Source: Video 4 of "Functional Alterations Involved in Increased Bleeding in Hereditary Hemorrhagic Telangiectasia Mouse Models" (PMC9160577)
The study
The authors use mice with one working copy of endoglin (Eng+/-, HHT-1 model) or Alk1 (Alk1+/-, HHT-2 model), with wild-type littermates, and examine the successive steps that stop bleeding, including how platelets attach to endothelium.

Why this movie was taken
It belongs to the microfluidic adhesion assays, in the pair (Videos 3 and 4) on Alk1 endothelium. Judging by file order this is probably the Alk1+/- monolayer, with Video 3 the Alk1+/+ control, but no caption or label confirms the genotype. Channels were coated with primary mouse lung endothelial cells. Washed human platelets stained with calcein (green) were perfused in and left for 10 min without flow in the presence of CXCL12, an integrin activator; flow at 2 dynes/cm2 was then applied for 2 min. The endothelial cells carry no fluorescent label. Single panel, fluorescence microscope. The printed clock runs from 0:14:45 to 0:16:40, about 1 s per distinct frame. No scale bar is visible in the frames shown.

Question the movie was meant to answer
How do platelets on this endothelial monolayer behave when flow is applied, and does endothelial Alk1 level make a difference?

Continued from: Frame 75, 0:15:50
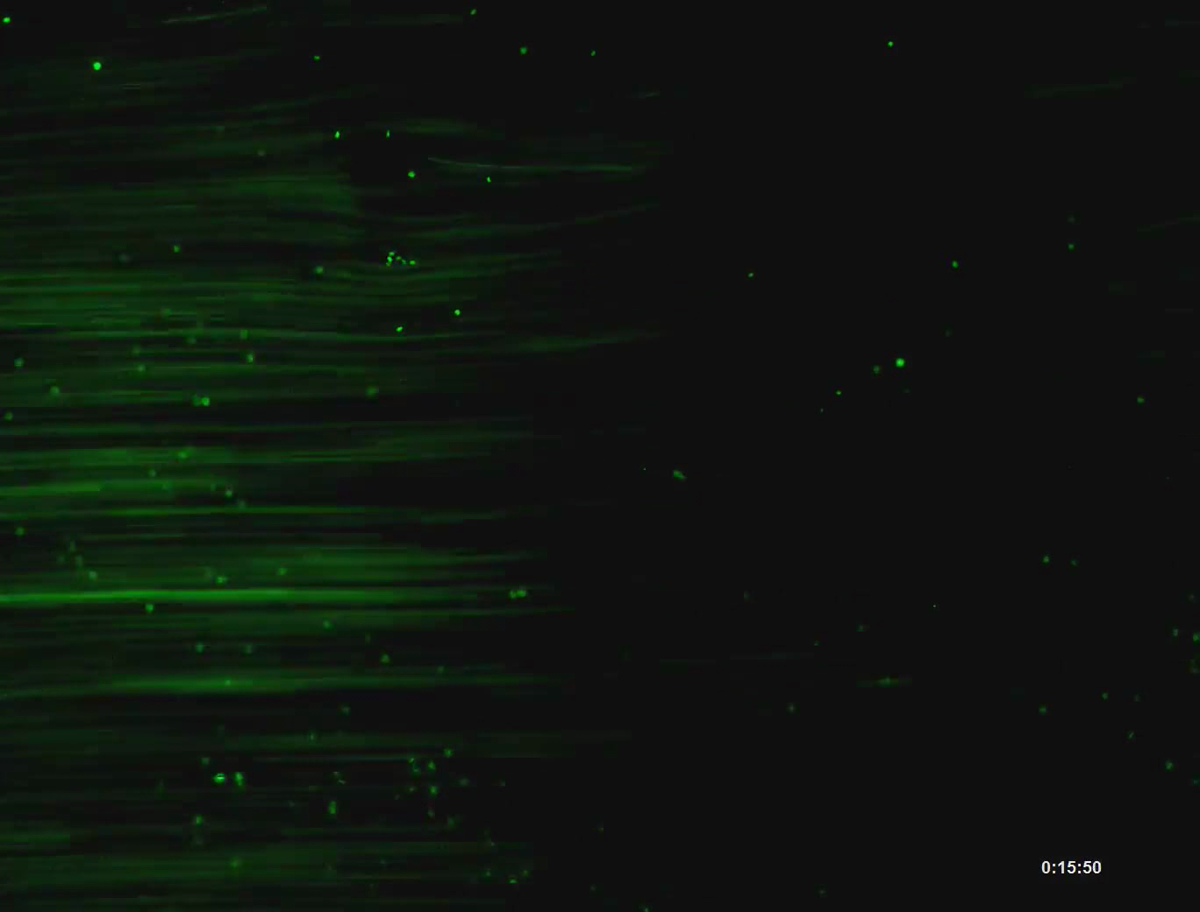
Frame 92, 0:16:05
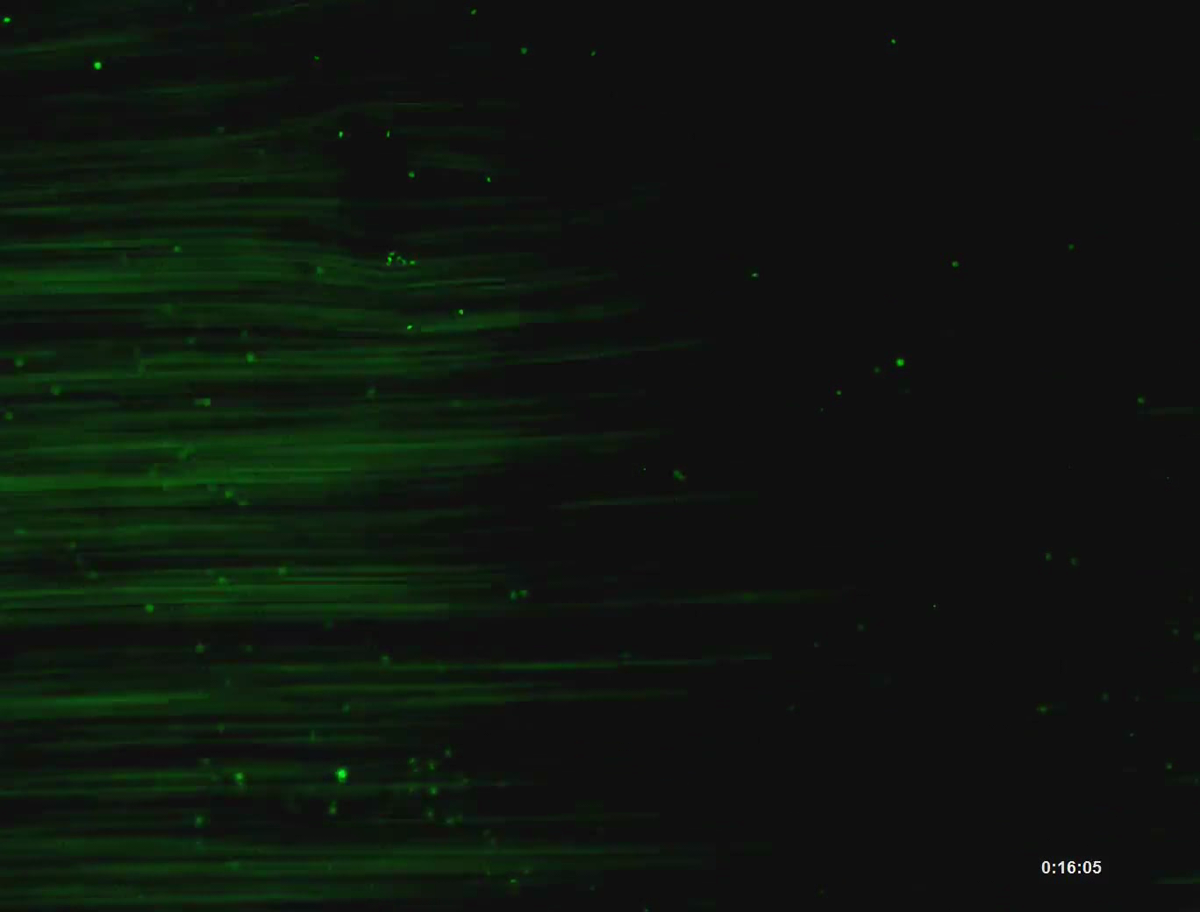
Most contacts still hold after more than a minute of shear, while new arrivals again sort by bond strength. The bright newcomer in the lower group leaves by 0:15:52 but its neighbour stays, so that capture was not lasting, as I had implied. Another, brighter body lodges well downstream of it between 0:15:58 and 0:16:00, where faint attached platelets already lay, and holds to 0:16:05. It may be a large platelet or a small group, probably helped by those neighbours.

Below the small cluster, a platelet thought to be firmly held creeps downstream, mostly after 0:15:59. A bright arrival stops between it and the next attached platelet for a single second at 0:16:02; a collision could have loosened it, but ordinary bond exchange is sufficient, since it was already creeping. Several other singles shift slightly the same way, so firm adhesion is slow slip rather than complete arrest for some.

The cluster, its upstream wedge still in place, and the mid-field oblique doublet persist. A few faint platelets disappear from view at right, but they had dimmed to near the detection limit, so detachment is not established. Continued traffic has still built no large aggregate.

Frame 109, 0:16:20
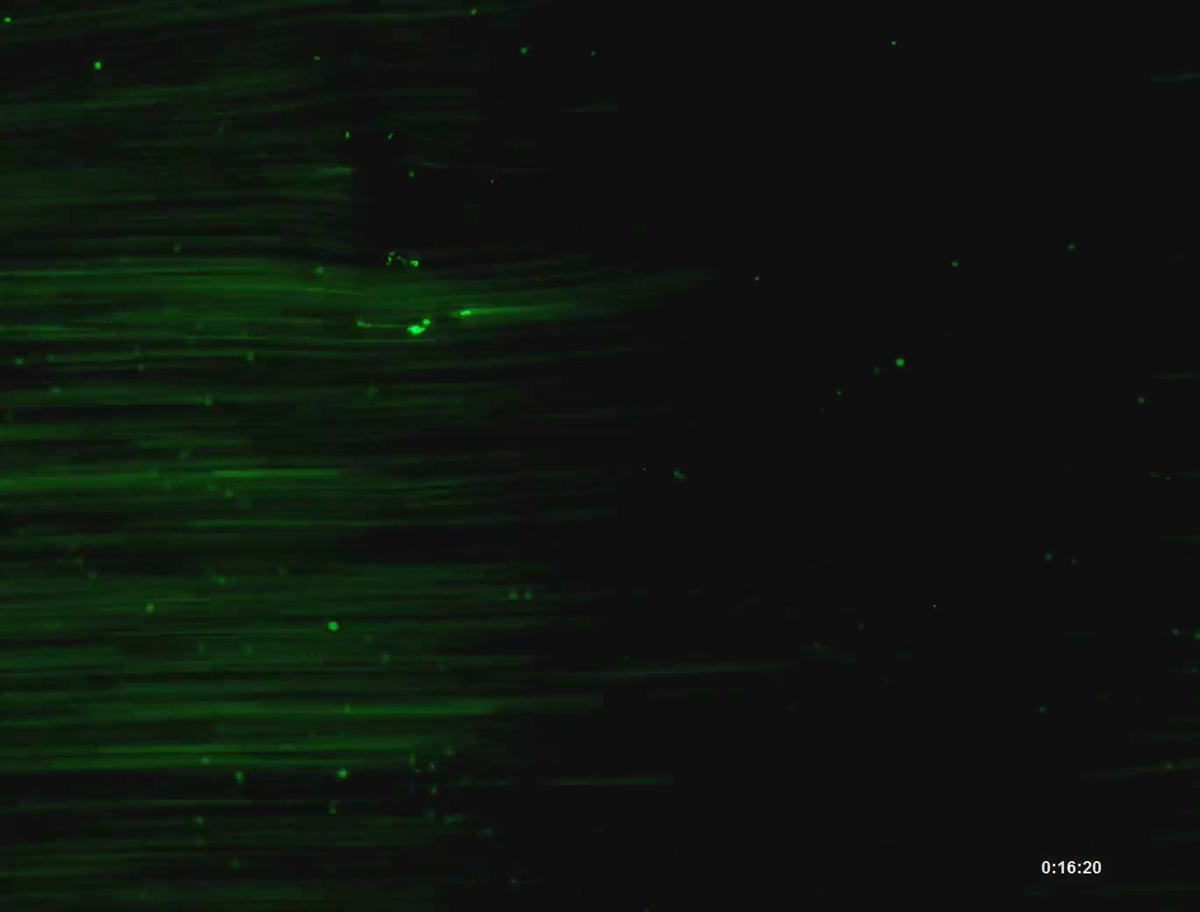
Just below the small cluster, two attached platelets have become a hotspot where passing platelets are caught, lost and caught again. The upstream one gains a bright partner at 0:16:09, is small again at 0:16:13, swells at 0:16:14 and shrinks at 0:16:15; two more platelets stop around it at 0:16:17, and by 0:16:20 it is a multi-lobed group. The downstream one gains a partner at 0:16:12 and keeps it. Bound platelets probably offer activated αIIbβ3 with bridging ligand, but many of these links fail within seconds.

The cluster itself does better: its downstream end abruptly doubles in brightness at 0:16:09 and stays bright, probably a further lasting member. So small aggregates can grow, although only the cluster has yet shown that it lasts.

A thin calcein line joins a dot upstream to the hotspot group. It could be a platelet braking during the exposure or a drawn-out membrane tether; similar short lines there seconds earlier favour repeated braking along one path.

Elsewhere, a bright arrival lodges by 0:16:10 where a faint platelet lay and holds to 0:16:20, while the large body in the lower group shrinks, probably losing a member. Several singles creep downstream, including one on the main obstacle's flank, but most older platelets hold.

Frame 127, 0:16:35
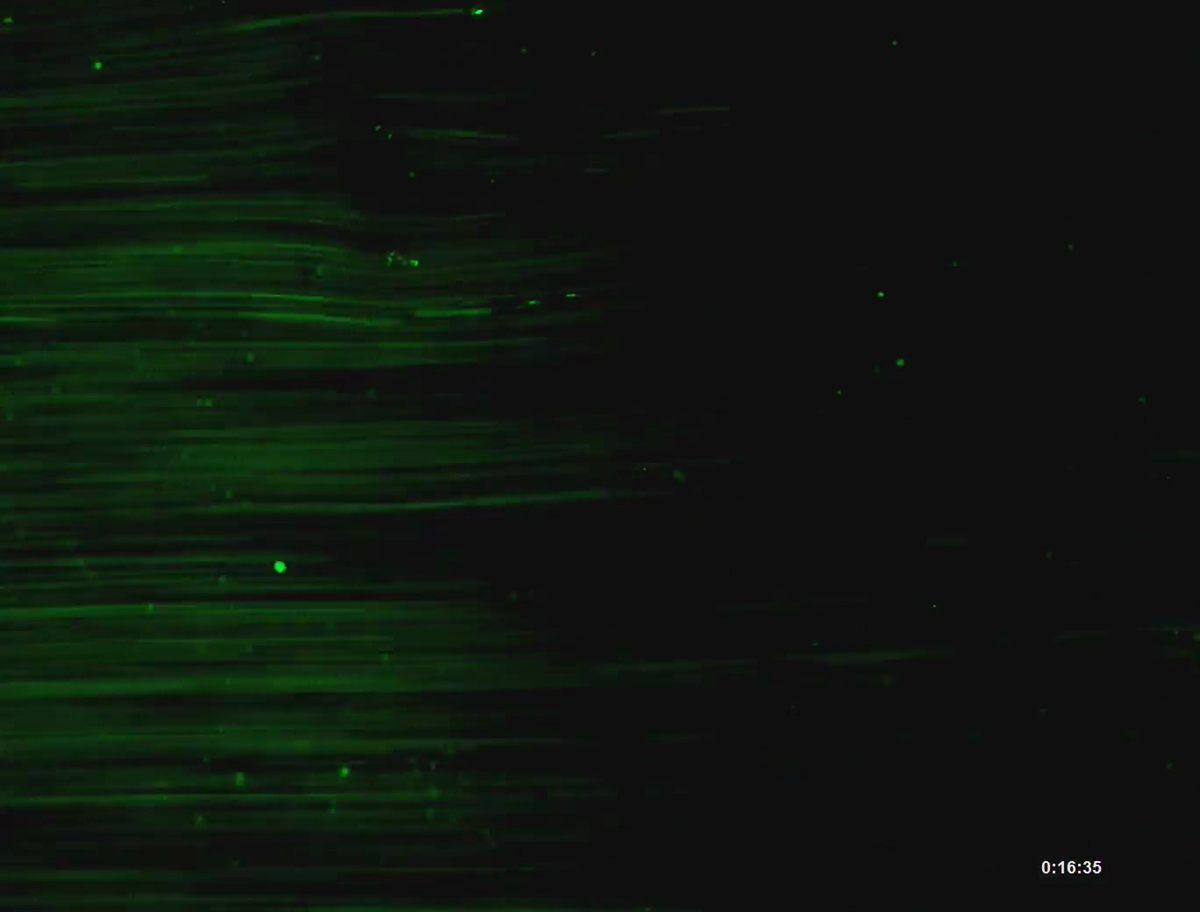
The aggregate that seemed to be starting below the small cluster has given way as a unit. Between 0:16:21 and 0:16:22 the bright multi-lobed group and the attached platelet ahead of it both jump about a dozen body widths downstream, by nearly equal distances, while other attached platelets do not move. They slide on in further steps, shed members by 0:16:24 and are almost still from 0:16:27 as three bodies: a faint trailing one, a bright one and an elongated leader. The likeliest reading is that added members raised drag beyond what the anchoring bonds could bear, and the chain stopped once it was smaller. Equal simultaneous jumps make a mechanical link probable, perhaps a membrane tether, a ligand strand or a shared piece of cell surface, though none is seen. The middle body brightens briefly at 0:16:33, so it still catches passing platelets.

A platelet on the main obstacle's flank also slides toward its neighbour, then nearly stops from about 0:16:25. The bright body above the lower group is gone by 0:16:27, whereas one at the upper edge brightens by then and holds, probably with a captured partner. A newcomer in the right half has held since 0:16:34; one in the left half at 0:16:35 is untested. The small cluster and mid-field oblique doublet persist.

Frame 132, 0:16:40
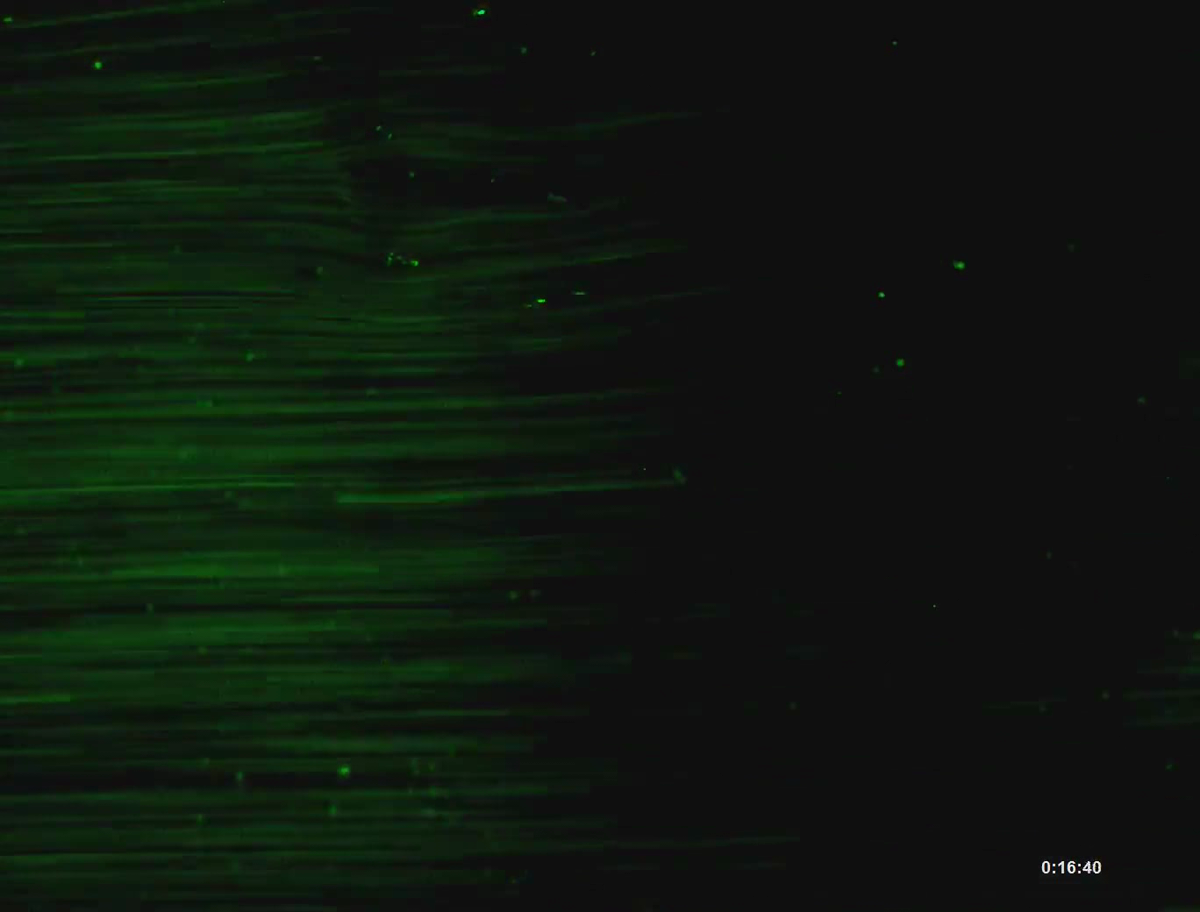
Adhesion ends the run with most bonds holding, while new contacts are tested within a second or two. The large bright body in the left half at 0:16:35 is gone by 0:16:36, so it only paused. Of two platelets stopping in the right half at 0:16:37, the one on open endothelium is lost by 0:16:38, while the other, lodged where a faint platelet already lay, stays to 0:16:40. Bound platelets probably offer activated αIIbβ3 with bridging ligand, though one such pair is weak proof.

Below the small cluster, the chain creeps downstream again by one to two body widths. Its bright middle body and its leader move in the same seconds and keep their spacing, again suggesting that they are linked. The middle one brightens at 0:16:36, but the gain does not last.

The small cluster keeps its bright downstream end, and the mid-field doublet and bright right-hand newcomer hold. At least about two-thirds of the platelets attached at 0:15:25 can still be found near their places, many very dim, so fading exaggerates the apparent loss. Few of the settled platelets bound firmly, some slip, and no large aggregate formed. Whether lower endothelial Alk1 alters this requires comparison with Video 3.

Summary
CXCL12 is meant to shift platelet integrins toward high affinity, so platelets resting on the endothelium can form bonds that shear then tests. At 0:14:45 about 2,800 calcein-loaded spots, mostly single platelets, lie on the monolayer. Flow starts at about 0:14:47, and by 0:14:48 only about one in twenty is still in place, so most were merely resting or weakly held. About 160 are stationary at 0:14:55, roughly 6%. Losses then become slow: of about 140 attached at 0:15:25, at least about two-thirds can still be found at the end. A heavier supply of free platelets arrives from 0:15:04, but captures are few. Many last only seconds; others persist. One small cluster grows from three platelets at 0:15:03 to five at 0:15:07 and six at 0:15:27, brightens further at 0:16:09, and survives to 0:16:40. A second group below it builds by 0:16:20, slides away at 0:16:22 and breaks down to three bodies by 0:16:24. Many attached platelets creep downstream and none clearly upstream, probably by breaking and re-forming bonds. On human endothelium, flow-resistant adhesion with CXCL12 depended largely on endothelial endoglin, an RGD-bearing integrin ligand (PMC5843676); no receptor is identified here.

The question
The movie partly answers it. It clearly shows how platelets behave under flow: nearly all detach within about two seconds, a minority of about 6% resists continued shear, and recruitment is slight. Late counts are unreliable, because attached platelets fade in place. The movie alone does not answer whether endothelial Alk1 makes a difference. In Video 3 a settled population of about 2,000 to 2,500 spots clears in a similar way, and about 4 to 6% are stationary before and after its resupply, so these two fields show no obvious difference. That is weak evidence: each is one field, neither genotype is labelled, Video 3's settled platelets shift before sustained flow, and its resupply is much denser. Replicate channels with known genotype are needed, ideally scoring the retained fraction within the first ten seconds of flow.

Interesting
First, neighbouring platelets can move as if linked. At 0:16:22 a group and the platelet ahead of it jump the same distance in the same second while other attached platelets stay still, and two companions do likewise at 0:15:18. A membrane tether, ligand strand or loose piece of cell surface could join them. I am confident of the joint movement, less so of the link. Staining for VWF and for platelet membrane would test it.

Second, two small groups close together meet opposite fates: the small cluster keeps its members, whereas the 0:16:20 group slides and sheds. The weak point may be the group's anchorage to endothelium rather than platelet-to-platelet links. Confidence is moderate. Blocking αIIbβ3, or endothelial endoglin, while tracking both kinds of loss would help.

Third, attached platelets dim with a half-time of about 30 s (newcomers about 20 to 70 s after arrival), while freshly arriving ones are bright. That fits photobleaching by continuous illumination, though dye loss after binding is possible. Confidence in the dimming is high, in its cause moderate. Intermittent illumination plus annexin V would separate them.

